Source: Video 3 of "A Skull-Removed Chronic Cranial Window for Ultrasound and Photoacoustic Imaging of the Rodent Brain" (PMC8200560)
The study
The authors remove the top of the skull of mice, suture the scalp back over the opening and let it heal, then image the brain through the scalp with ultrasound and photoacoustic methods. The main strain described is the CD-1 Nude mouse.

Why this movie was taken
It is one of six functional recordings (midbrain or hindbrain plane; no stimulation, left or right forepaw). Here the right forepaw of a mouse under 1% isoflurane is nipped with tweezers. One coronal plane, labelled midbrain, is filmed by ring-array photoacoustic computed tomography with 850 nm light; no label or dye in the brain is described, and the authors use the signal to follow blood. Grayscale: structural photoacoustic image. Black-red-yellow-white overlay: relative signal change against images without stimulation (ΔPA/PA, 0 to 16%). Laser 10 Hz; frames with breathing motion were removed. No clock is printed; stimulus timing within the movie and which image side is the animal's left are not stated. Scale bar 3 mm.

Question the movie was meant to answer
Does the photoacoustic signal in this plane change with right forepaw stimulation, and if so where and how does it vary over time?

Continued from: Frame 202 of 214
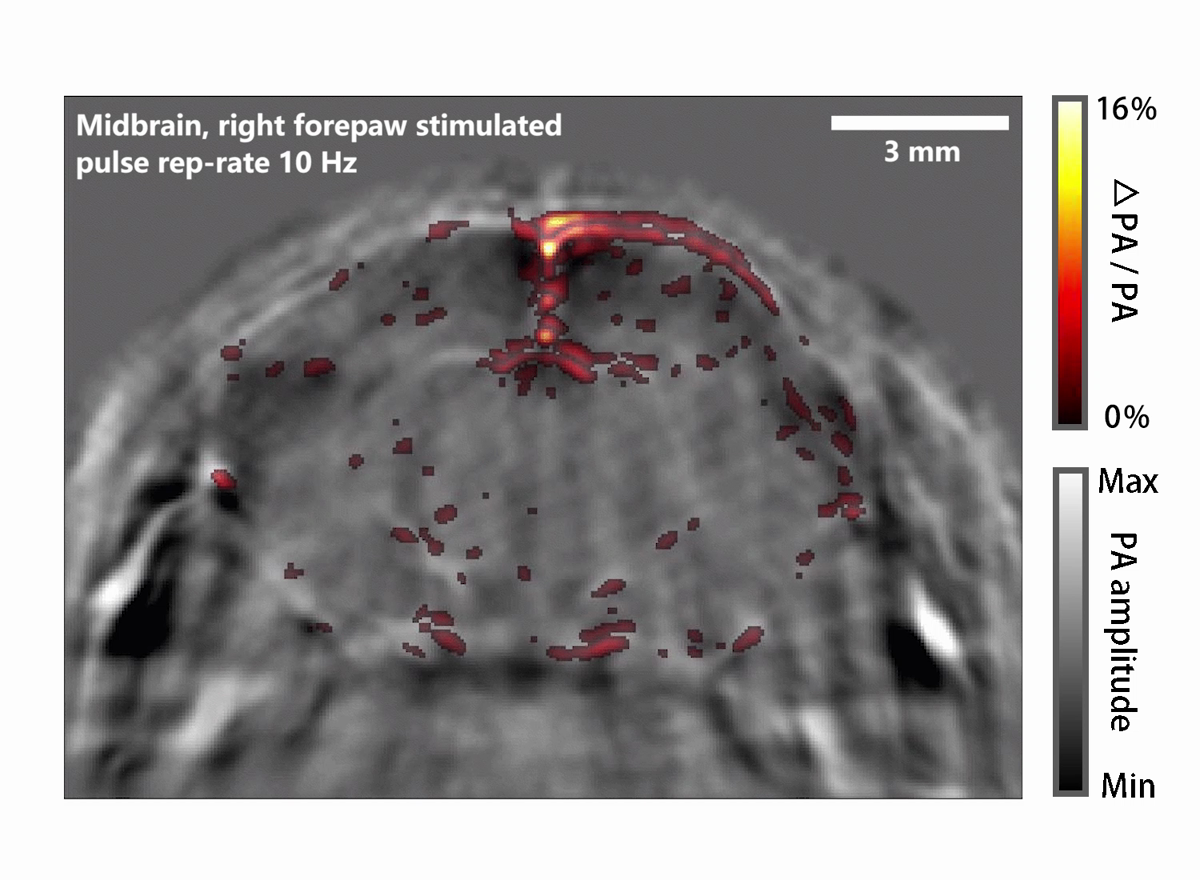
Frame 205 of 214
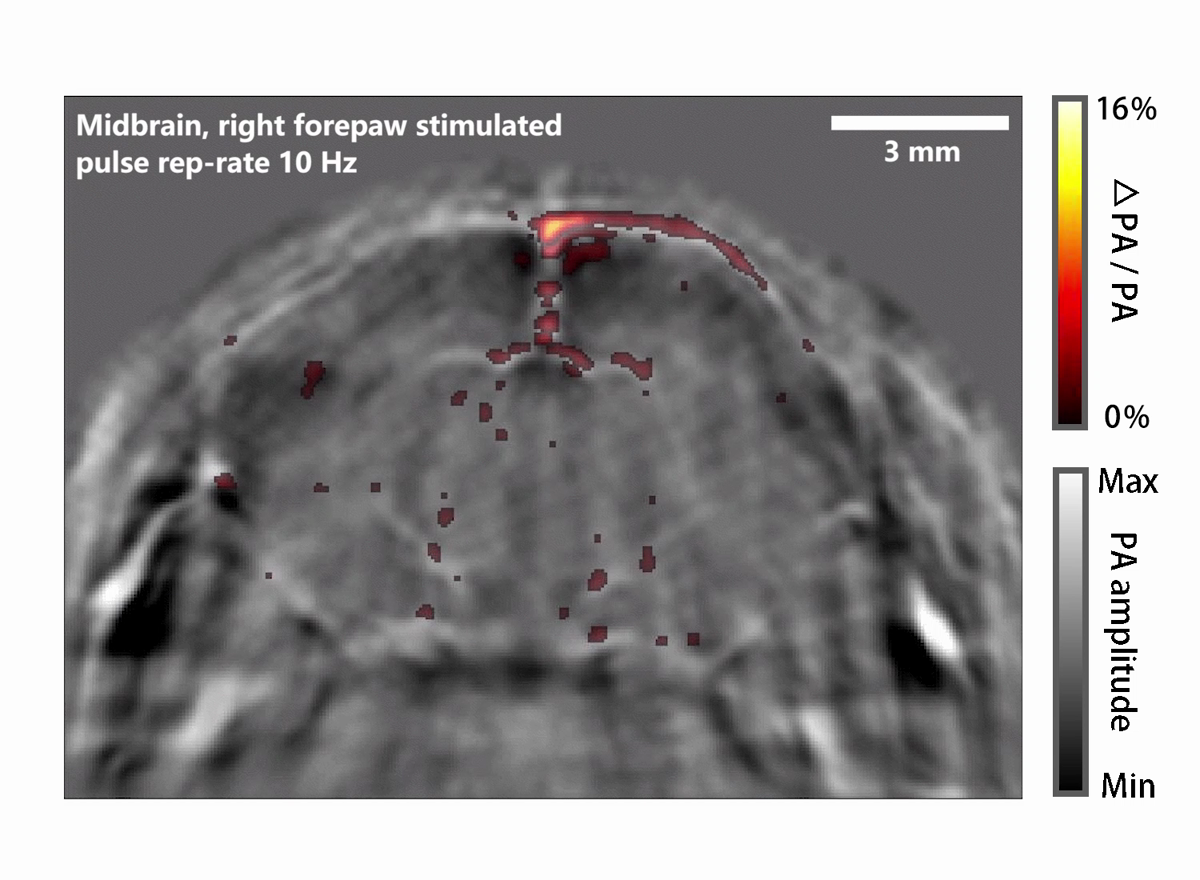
The fourth large surge has ended as abruptly as the others: blood signal held for one repeated image, then fell in a single step, but vessels fell unequally. The presumed sagittal sinus kept roughly 9–10%, and the dorsal vessels beside it still carry a nearly continuous rise, now largely one band rather than two. The point just below the sinus fell much further, from about 13–15% to a weak remnant, while a patch of tissue beside the upper fissure stayed raised.

Dimmer light alone should lower neighbouring vessels more proportionally, so the sinus and upper fissure vessels probably shifted slightly or changed calibre, as with breathing or pulsatile filling. The arch broke into short segments, and most skull-base patches disappeared. The outer-cortex patches of the more active hemisphere vanished, while one in the opposite hemisphere survived, the reverse of what a response confined to the more active side would give.

The surviving one-sided dorsal rise recurs in many phases and follows surface vessels, so it does not by itself show a forepaw response. No thalamic or wide cortical territory retained a coherent rise.

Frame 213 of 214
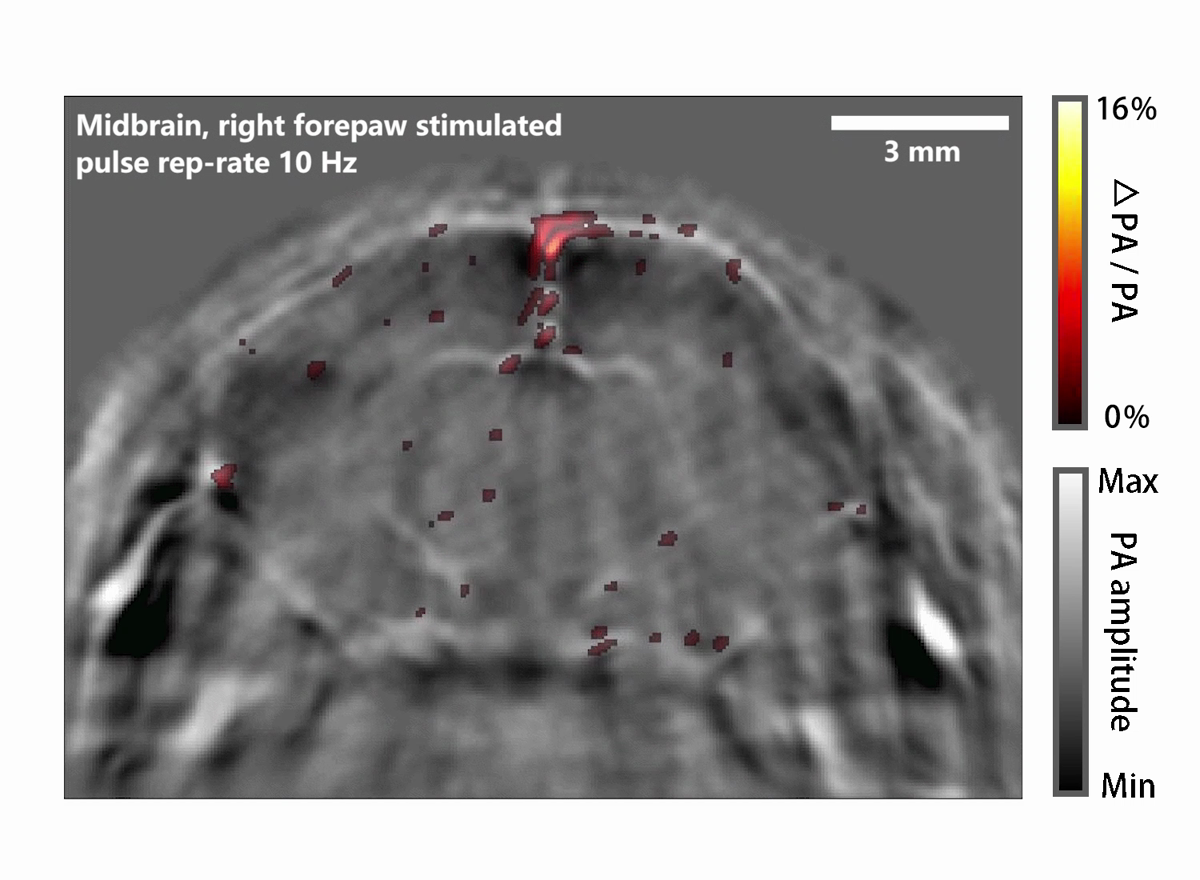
The blood signal made one more moderate swing and then moved sideways around the midline. The presumed sagittal sinus rose to about 12–13%, with paired bands on the dorsal vessels and arch, then dropped in one step to about 5–7%. In the last step its hottest point moved just below the sinus and the rise crossed the upper fissure: the patch on the more active hemisphere's side vanished while the opposite flank gained signal. The arch kept only a spot or two, and the dorsal band a short stub with specks.

A gain on one flank paired with a loss on the other suggests slightly displaced vessels, probably by breathing or pulse, rather than weaker light alone. The outer-edge vessel spot of the less active hemisphere enlarged as the arch faded, again hinting at partly separate motion or filling.

The movie therefore ends with blood signal fluctuating mainly around midline and surface vessels. On its own, without stimulus timing or a sustained cortical or thalamic rise, it neither shows nor excludes a forepaw response. The companion recordings of this plane add weight: without stimulation almost no rise appears, and with the left forepaw nipped the outer rise lies over the other hemisphere. The one-sidedness therefore follows the paw, by a neural, systemic or mechanical route that these movies cannot separate.

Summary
In the brain, active neurons normally dilate nearby arterioles, and oxygenated blood drains into surface veins. In mice, evoked vessel changes build over seconds, with arteries faster than veins, and are weak under isoflurane [PMC7317444]. At 850 nm, photoacoustic signal most likely reports haemoglobin: blood volume, oxygenation, or vessel position.

Blood signal was already raised at frame 1, by about 9–10% at the presumed superior sagittal sinus. The rise followed the midline fissure to an arch at its base and ran along one hemisphere's dorsal surface. It then swung repeatedly between near-baseline and high levels, often between one image and the next. The broadest surges, about 13–15%, were at frames 78, 164, 194 and 202, and each had dropped by frames 81, 166, 197 and 205. Small outer-cortex and skull-base patches multiplied with them.

The roughly 77 images are each held two or three movie frames; if each is one pulse, swings take about a tenth of a second, but removed breathing frames make real durations uncertain. Such swings, and shifts between neighbouring vessel flanks (frames 136, 205, 213), fit breathing or pulse moving or filling vessels better than arteriole dilation. Fluctuating light may contribute. The grayscale image appears to be a fixed background, so movement is inferred from the overlay alone, which shows no decreases.

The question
The answer is a qualified yes. Blood signal changes mainly in the presumed sinus, fissure vessels, arch and one hemisphere's dorsal surface (frames 1, 164, 194), and fluctuates by up to about 15%. In the companion no-stimulation movie of this plane the overlay never exceeds about 1%.

The side follows the paw. Away from the midline, the raised area here is about three times larger on one hemisphere and dominates it in 97% of frames; in the left-forepaw movie the opposite hemisphere dominates in 95%. The right-forepaw hindbrain movie favours the same side as here. This could be a crossed response, but the animal's left is unmarked.

Neuronal origin is not shown. The rise is present from the first frame, no stimulus time is given, and no cortical or thalamic territory keeps a coherent rise. A nipped paw could also tilt the head or raise pressure. The sinus lies about half a millimetre deeper in the no-stimulation movie, so position may matter if those images are the baseline. No common time course appears: the raised area shrinks through the left-paw movie but not clearly through this one.

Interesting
First, the asymmetry persists while its amplitude swings (frames 1, 81, 164, 194) and mirrors when the other paw is nipped. A crossed vascular response modulated by breathing or pulse, or a small head tilt, could explain it; one movie per paw cannot separate them. Repeat with marked sides, timed nips, a fixed head and forepaw cortex in the plane.

Second, signal moves between the sinus, the point just below it and the fissure flanks, sometimes in opposite directions (frames 136, 205, 213), and the balance drifts toward the sinus, whose average rises from about 6% in the first third to 9% in the last. Vessels probably shift or change calibre; I am moderately sure. Without its bony roof, the brain might pulsate more, which is a guess. Image faster with heartbeat and breathing recorded, and compare with intact-skull mice.

Third, an outer-cortex patch in the less active hemisphere recurs and sometimes outlasts its counterpart (frames 122, 205, 213). Both patches lie where resting signal is weak, so small changes look large; a bilateral or systemic response is also possible. Confidence is low. Show absolute changes, and measure flow by Doppler and oxygenation with several wavelengths.

